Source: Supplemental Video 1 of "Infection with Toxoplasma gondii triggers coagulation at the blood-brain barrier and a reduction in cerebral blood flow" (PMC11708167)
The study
The authors infect mice with the parasite T. gondii and use live imaging and fixed tissue to examine brain blood vessels, the blood-brain barrier and cerebral blood flow at different stages of infection.

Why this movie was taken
To look directly at cortical vessels in a living, isoflurane-anaesthetised Tie2::eGFP-Claudin-5 mouse, 9 days after infection, by two-photon imaging through a cranial window. Green is eGFP-Claudin-5, a tight junction protein outlining endothelial cell borders. Red is shared: tdTomato-expressing parasites and, after tail-vein injection, Biocytin-TMR, a small (860 Da) dye marking perfused vessels. The movie scans through z-planes of one field of view before and after dye injection, so successive frames within a scan are mainly changes in depth, not time. The first frame is before dye and the last after. Plane spacing, scan direction and the exact switch point are not stated; no clock or scale bar is visible in the first and last frames.

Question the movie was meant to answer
How is the injected dye distributed in and around the cortical vessels of an infected mouse, near parasites and elsewhere?

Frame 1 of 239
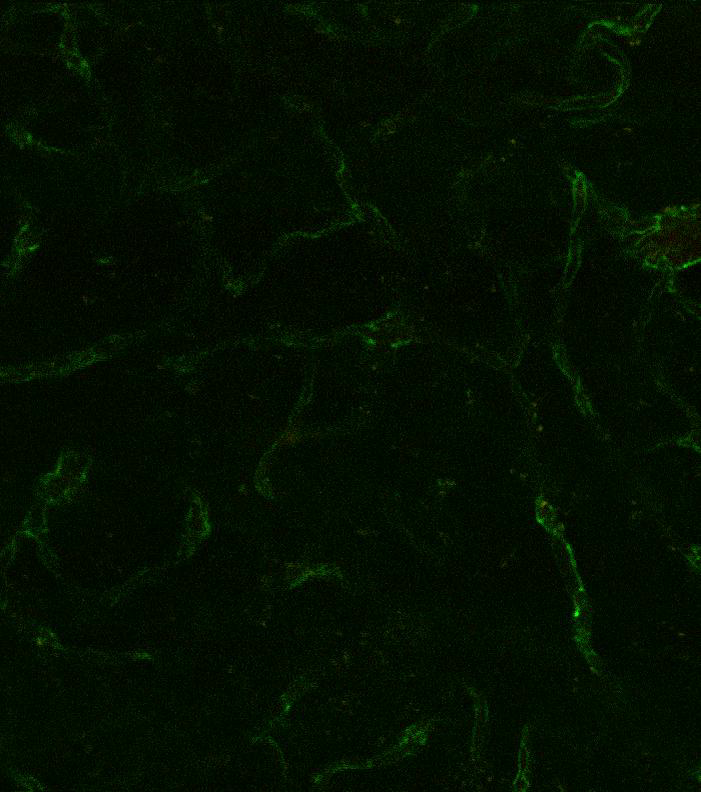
Endothelial cells line the cortical capillaries and seal their borders with tight junctions, and eGFP-Claudin-5 traces those borders here as paired or braided strands along narrow, branching vessels and a denser mesh around a wider vessel at the edge of the field. Claudin-5 restricts the passage of small solutes between endothelial cells. In healthy cortex, with pericytes and astrocyte endfeet supporting the barrier, a tracer like 860 Da Biocytin-TMR stays largely in the blood.

Nine days into infection, *Toxoplasma* has typically reached the brain, and the inflammation it provokes could loosen junctions or alter flow. The injection will test both: dye filling a lumen shows that plasma reaches that vessel, and dye spreading into the parenchyma would suggest leak.

Before dye, most lumens are dark in the shared channel, so this is the baseline. The junctional strands look continuous over many segments; the gaps are probably vessels leaving this optical plane, and labelled junctions do not prove a tight seal. No clear parasite cluster is visible. Small specks that emit in both channels are more likely autofluorescence than tdTomato parasites. Weak shared-channel signal inside the wide vessel precedes the dye, so it cannot be counted as perfusion; autofluorescence is one possible source.

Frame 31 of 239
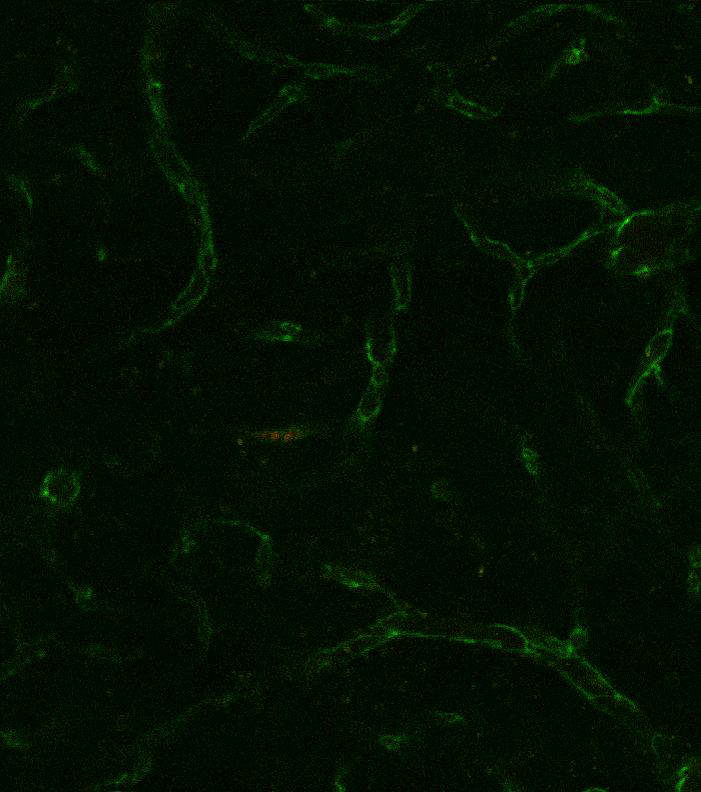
The endothelium forms one connected network. As the optical plane moves through it, a capillary fork comes into view joined to the wide vessel, which stays in nearly the same place while neighbouring capillaries enter and leave. That persistence suggests a penetrating arteriole or venule running along the depth axis. The appearing and vanishing junction strands are therefore depth, not remodelling, supporting the earlier reading of the gaps. Paired Claudin-5 strands bound dark capillary lumens, with no sign of dye arrival.

The new finding is a short row of shared-channel puncta along a capillary segment. Because capillary lumens are still dark, these are plausibly tdTomato parasites in or against the vessel wall; *Toxoplasma* is known to infect endothelial cells. An autofluorescent perivascular macrophage or pericyte could look similar, since the puncta also emit in the Claudin-5 channel. A faint trace of this spot was already present in the first frame, so my earlier "no clear cluster" reflected depth. It is now a candidate site for checking dye.

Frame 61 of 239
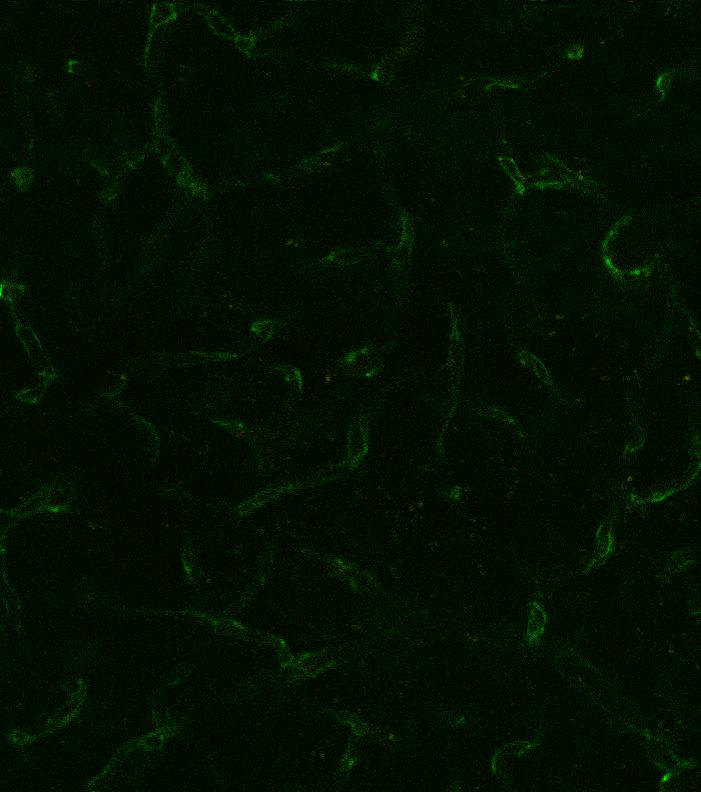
The capillary bed keeps its connected form as the optical plane moves on. One long capillary resolves into a branch point, the large branching vessel drops out of view, and new short segments appear. Their smooth entry and exit fits depth, not junction turnover. The wide vessel persists but shifts slightly, so it probably runs obliquely. Its Claudin-5 outline is now a crescent, and the open side is more likely wall or a branch outside this plane than lost junctions. Lumens remain dark, and even the wide vessel's weak pre-dye signal declines, so there is no sign of dye arrival.

The candidate parasite row stays bright for several planes as a string of beads, then fades to a trace. The planes just before had shown a Claudin-5-lined capillary running from the mid-field vessel to the row, so it lies in or against a vessel. The signal stays local instead of following the connected lumen, as expected of a cell or parasite group. Its beads are about 1.5 to 2 times stronger in the shared channel than in the Claudin-5 channel, whereas isolated specks are mostly equal or weaker. This favours tdTomato parasites, though an autofluorescent perivascular cell remains possible. The fading does not show clearance.

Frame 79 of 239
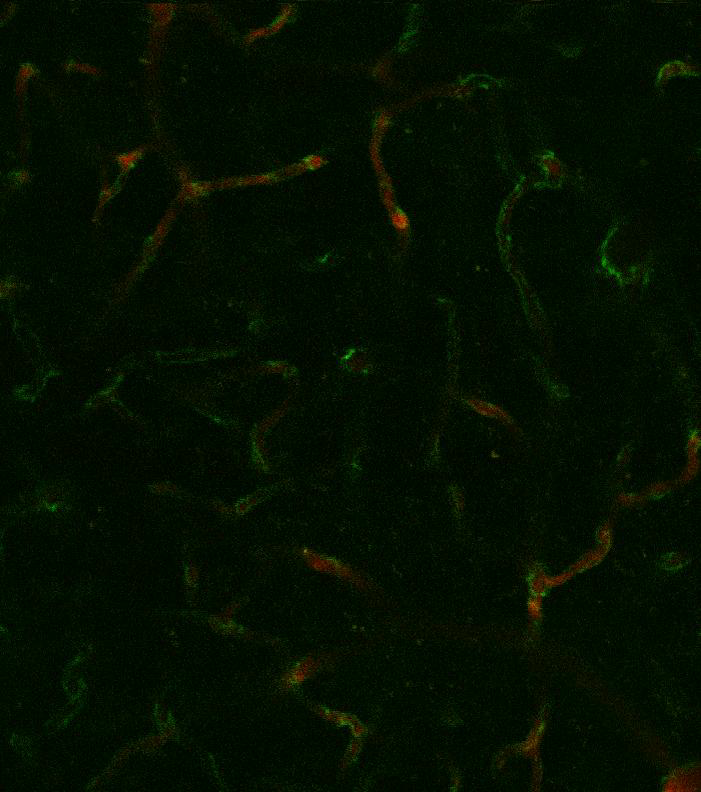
Plasma carrying Biocytin-TMR is now reaching part of the capillary network. Some capillaries that were already in view with dark lumens, including a large fork, now carry dye between their Claudin-5 borders, while the junctional outlines have changed little since the dye-free views, so depth cannot explain the signal. It emerges faintly first, in a winding capillary and a large vessel at the field's lower corner, then strengthens in many segments. No clock is shown, so this ramp gives the order of filling, not the speed of flow.

Filling is uneven: several well-outlined capillaries stay nearly dark, including one beside the wide vessel, and one branch fills much more than its parent segment. Late arrival, slow flow or blockage could each explain this. The wide vessel is still almost at its pre-dye level, although its wall is in the same plane as filled capillaries. That would fit a late-filling venule better than an arteriole.

Dye follows vessel paths, with no clear parenchymal halo yet; the diffuse bands look like out-of-focus vessels. The candidate parasite row lies outside this plane, and dye will make shared-channel identification harder when it returns.

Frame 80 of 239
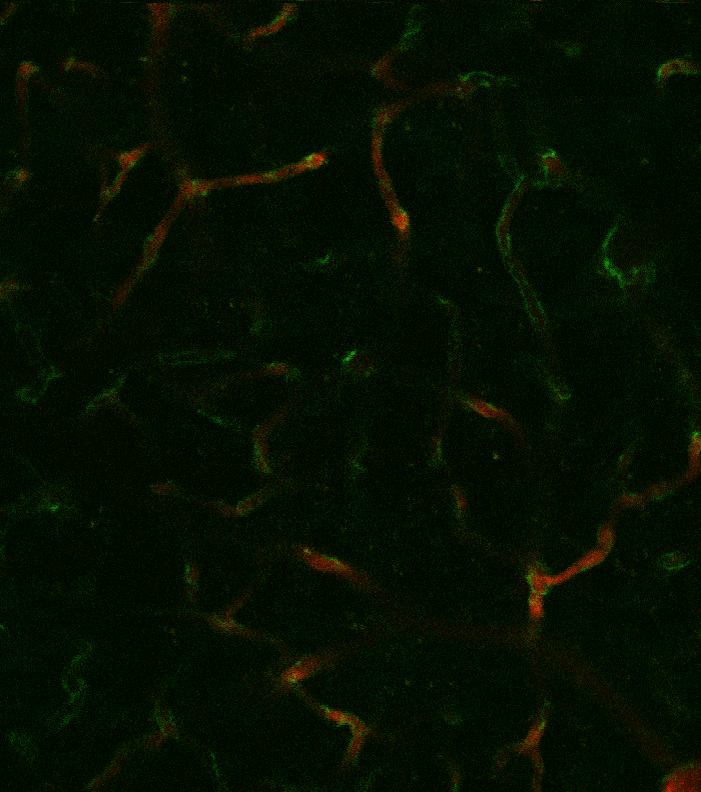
The perfused capillaries carry slightly more Biocytin-TMR signal, most clearly at the branch point near the large filled vessel, where the lumen stands out more strongly between its Claudin-5 borders. A nearby short segment that was mostly junctional label now shows dye too, and a faint path runs from it toward that branch point, so the two are probably connected. The junctional outlines barely move over this frame and the few before it, so most of the gain is added dye, with at most a small step in depth.

Filling remains uneven: the long capillary beside the wide vessel keeps clear paired junction strands but only a trace of dye, and the wide vessel stays almost at its pre-dye level. Because filled and empty lumens share this plane, the difference is one of arrival or flow. The early vessels probably lie closer to the arterial supply, which keeps a late-filling venule the better reading of the wide vessel.

Dye still follows vessel paths without a distinct parenchymal halo, though a weak early leak could be missed.

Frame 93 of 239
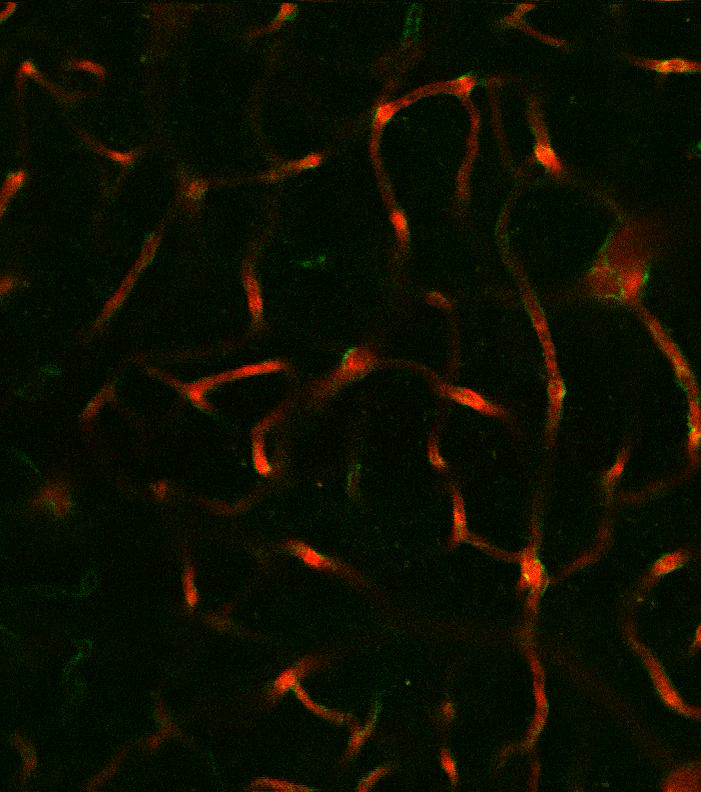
Plasma reaches most of the capillary network in this field, including vessels that had looked poorly filled. The long capillary beside the wide vessel gains Biocytin-TMR between its Claudin-5 borders and can be followed to the lower branch point, so blockage there is now unlikely; it was simply late. The wide vessel also fills, from almost its pre-dye level at frame 80 to several times that now, as does the capillary joined to it. It therefore receives dye after the fork and lower branch point, as expected of a venule that drains capillaries, although slow flow could give the same order.

Depth adds to the pattern: the large fork and one arm of the lower branch point dim while neighbours brighten, as expected when the optical plane moves. Patchy dye along some capillaries may reflect blood cells displacing plasma. A few Claudin-5-outlined segments still lack clear dye, which could mean late or poor perfusion.

Tissue between vessels stays mostly dark. The haze beside the wide vessel and a soft patch on the opposite side of the field could be out-of-focus lumens, so neither establishes leak. Weaker Claudin-5 contrast does not show junction loss, and the candidate parasite row is not in this plane.

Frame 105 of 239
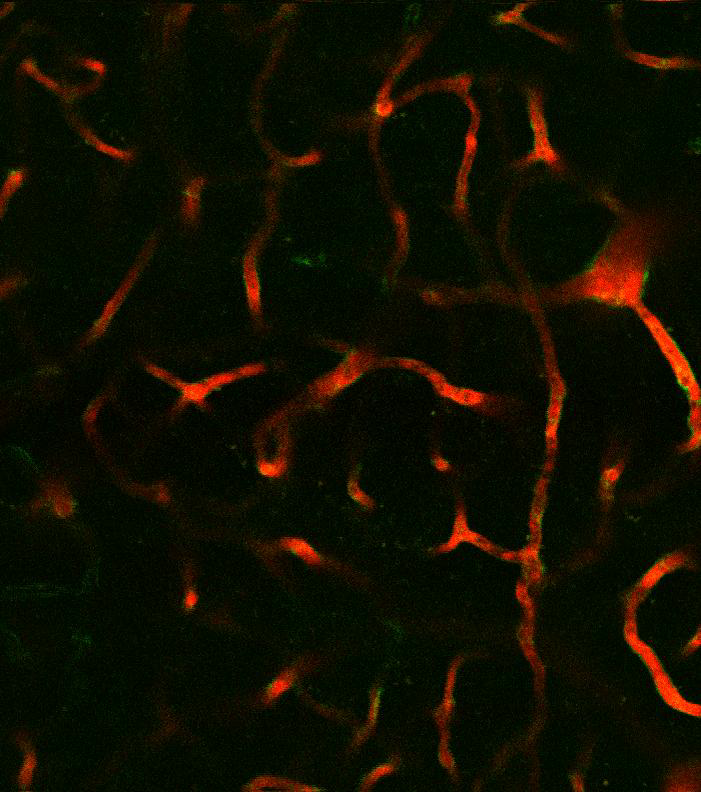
Plasma reaches further segments that earlier looked empty, and the late vessels continue to fill. The short Claudin-5-outlined capillary in the middle of the field now carries Biocytin-TMR, mainly at its lower end. The long capillary fills more evenly down to the lower branch point. The wide vessel keeps brightening, as expected of late drainage, and reveals a side branch passing across that capillary's path. Its Claudin-5 mesh gives way to a filled interior with label along the rim, as expected when the optical plane moves from the endothelial wall into the lumen. Loss of the mesh is therefore not junction breakdown.

Other branches appear as neighbours fade, so depth explains part of the change and added dye the rest. Some endothelial tubes still lack dye: faint outlines on the side away from the wide vessel, and a short Claudin-5 streak in mid-field that has stayed undyed beside two filled capillaries.

The soft patch gains a compact bright core, favouring a vessel coming into focus over leak. The haze by the wide vessel remains unresolved, while most parenchyma stays dark. The plane of the candidate parasite row has not returned, so leak beside it cannot yet be judged.

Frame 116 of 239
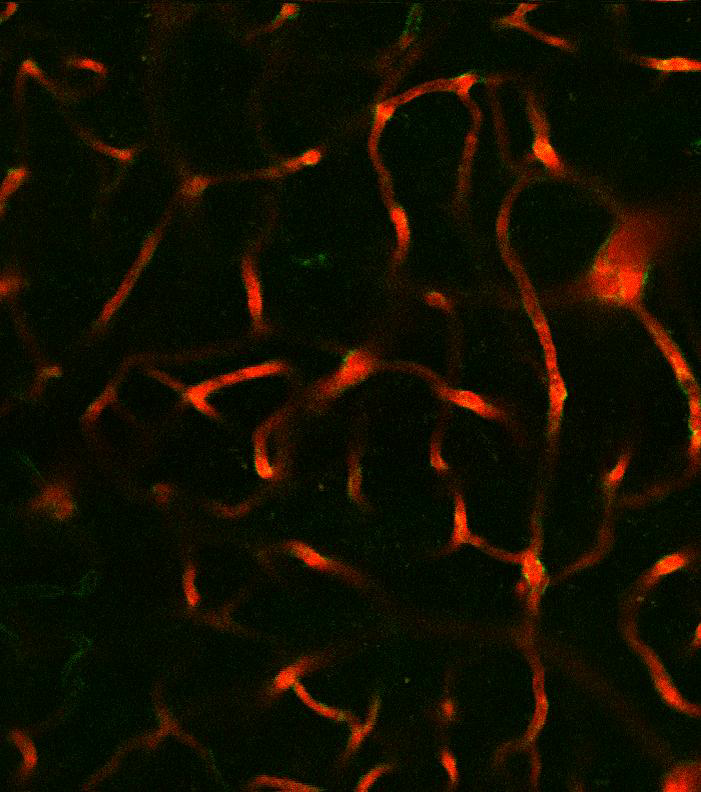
The perfused capillaries prove to be one continuous, branching bed, and dye is still building up in it. The wide vessel's side branch strengthens, then fades, and the view returns almost to its appearance at frame 93, so the scan direction reversed near frame 110 and the side branch did not lose flow. This is a second pass through the tissue, not a replay: the same lumens are brighter than before, roughly one and a half times overall and more in the wide vessel. That supports its late filling.

Segments that had looked like isolated dye-filled stubs now join up. A mid-field capillary runs down to a three-way junction, and another branch connects to the long capillary's lower branch point, where Claudin-5 still edges the dye-filled lumen.

On the side away from the wide vessel, one endothelial tube has paired borders but no dye on both passes. At the turning point a dye-filled capillary from the soft patch runs up to its end, and the dye stops there. An irregular outline nearby and the short mid-field streak also stay undyed. Poor perfusion is likely, with no cause assignable. The soft patch and haze persist without clear spread, and intervening parenchyma stays largely dark.

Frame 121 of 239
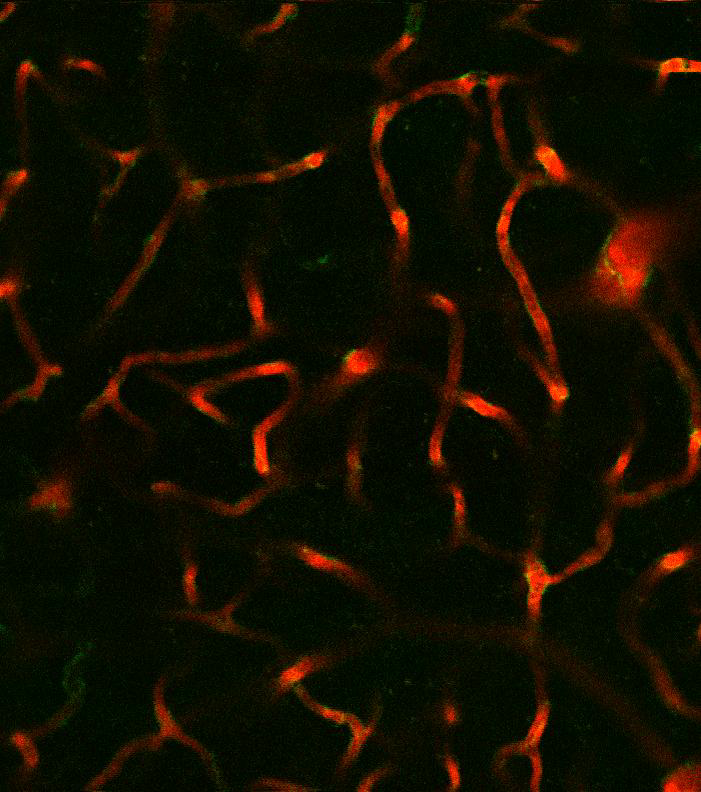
The perfused capillaries still form a connected bed, but a few lumens outlined by Claudin-5 receive little plasma. On the side away from the wide vessel, an irregular outline now meets a dye-filled stub, with only a trace of Biocytin-TMR entering it. At the field's edge, another capillary keeps a visible outline beyond the point where its bright dye ends. With endothelium and dye visible in the same view, depth alone is a less comfortable explanation, so this strengthens the case for poor perfusion. A stalled blood cell or adherent leukocyte could cause it; brief stalls also occur in healthy cortex (PMC10495839).

Elsewhere the changes fit depth, as the plane retraces levels first passed near frame 85. The long capillary fades below a bright node, where another branch appears, while a mid-field capillary and the link to the lower branch point become continuous. A Claudin-5 seam sharpens across the wide vessel, confirming that its junctions were not lost. The wide vessel is now far brighter than when these levels were first passed, which fits its late filling. The haze and soft patch have not spread, and the candidate parasite row's plane has not yet returned.

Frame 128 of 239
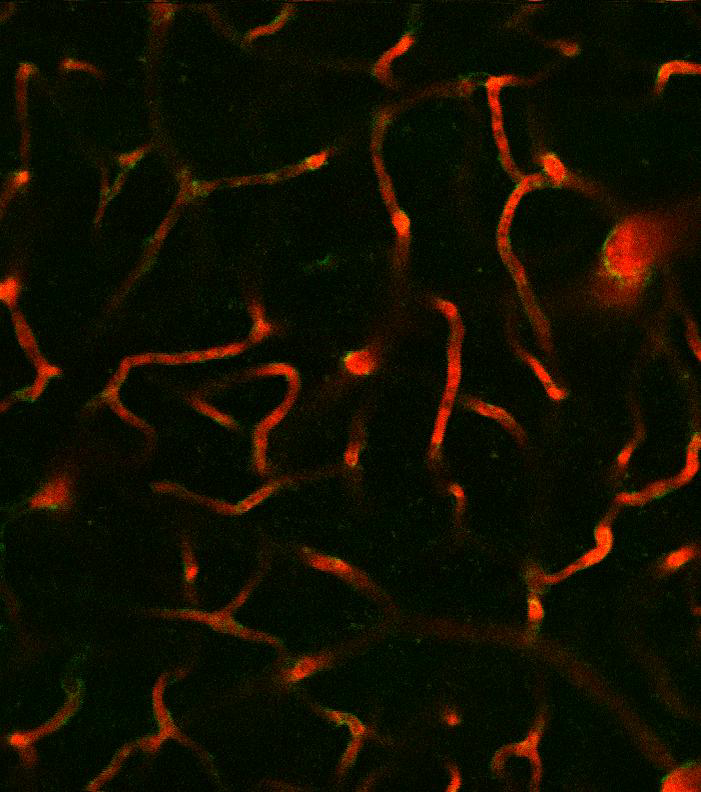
Plasma enters only part of the irregular Claudin-5-outlined capillary on the side away from the wide vessel. Its dye-filled stub now extends as a curved lumen up to the hook of the outline, so the lower part is perfused, but the upper end beyond the hook still shows junctions without dye. The perfused front moves with the plane, so lumen and wall partly lie at different depths; a stalled or empty upper end remains possible. The other candidate, at the field's edge, stays unresolved because its outline fades too.

The long capillary dims toward its lower node while a second branch meeting that node brightens, so the vessel probably turns through depth and flow need not have dropped. Small dark gaps differ between views along several dye-filled capillaries, plausibly blood cells displacing plasma, though depth and noise also contribute.

The wide vessel loses its crossing seam and shows a filled lumen with Claudin-5 along part of its rim. Two branches now join the broad, faint band, supporting an out-of-focus vessel over leaked dye. The parenchyma stays largely dark; the haze beside the wide vessel persists without clear spread, and no parasite can be identified.

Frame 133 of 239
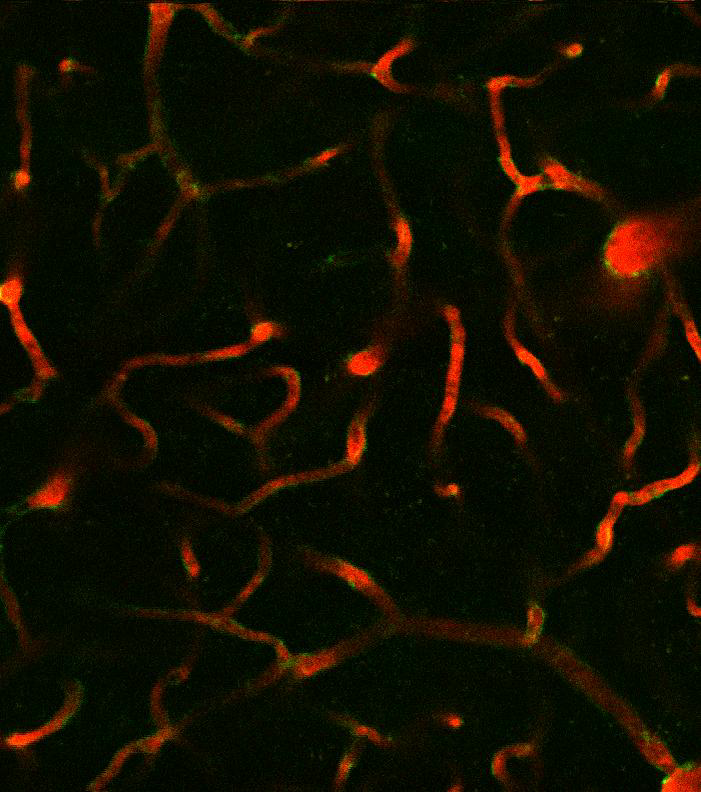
The perfused bed now shows its hierarchy: a larger branching vessel serves capillaries across the lower field. The faint band sharpens steadily into a dye-filled lumen, with Claudin-5 along parts of its wall, a short capillary meeting it and a brighter wide vessel at its far end. This settles the band as vessel, not leaked Biocytin-TMR. Flow direction is not seen directly, but the vessel at its far end and the branch point above it were among the first lumens to take up dye, so this tree is probably on the arterial side.

Depth explains most other changes. The capillary near the original wide vessel fades below its fork while its neighbour stays bright, and a winding capillary becomes continuous toward the wide vessel. The haze below that vessel weakens as its rim and adjoining capillaries resolve, which favours out-of-focus lumen over leak.

Dye occupies the curved lower part of the capillary with the irregular outline; its upper end has left the plane without filling. The mid-field Claudin-5 streak lengthens into a short strand that still lacks dye, as it has since other capillaries filled, so a non-perfused segment is now likelier than grazed endothelium. Parenchyma stays largely dark, and parasites remain indistinguishable.

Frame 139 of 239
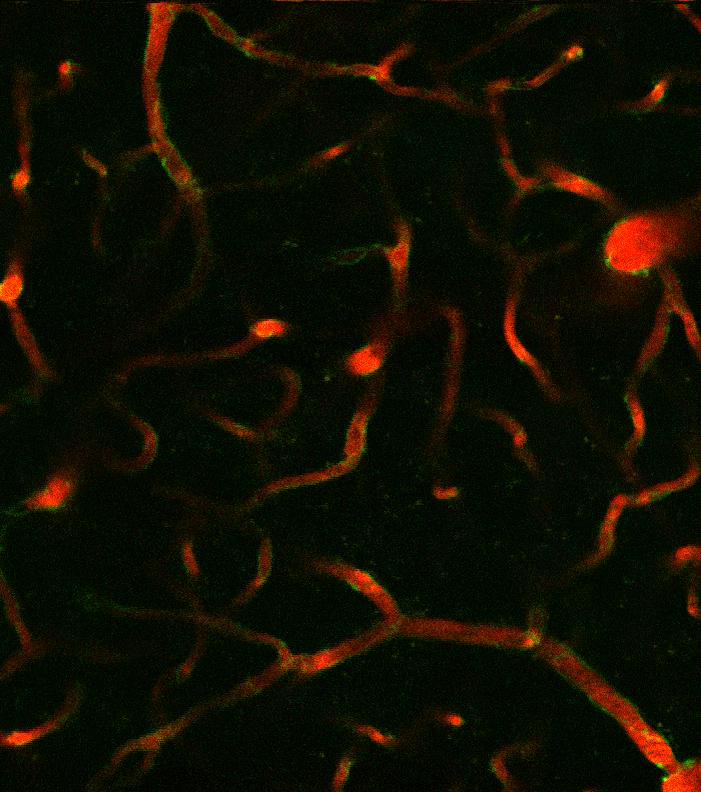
Plasma fills the connected bed but largely stops at one side branch. The short mid-field Claudin-5 strand now resolves into paired borders around a dim, narrow lumen, tapering away from a dye-filled capillary that it meets at a pointed junction. Dye inside it is under a fifth of that in the capillary it joins and fades further toward the tip. With both walls and the perfused neighbour visible together, grazed endothelium is less likely, making this the strongest candidate yet for a poorly perfused segment. A trapped blood cell or leukocyte, a regressing capillary or a blind sprout could each explain it. Neither parasites nor infection can be assigned as the cause.

Other gradual changes fit depth: the large branching vessel sharpens, the capillary below the wide vessel widens into a fork joining the winding capillary, and a looping junction emerges under the neighbouring fork while a mid-field capillary fades. Biocytin-TMR stays along vessel paths, with no spreading parenchymal signal; the haze under the wide vessel remains faint.

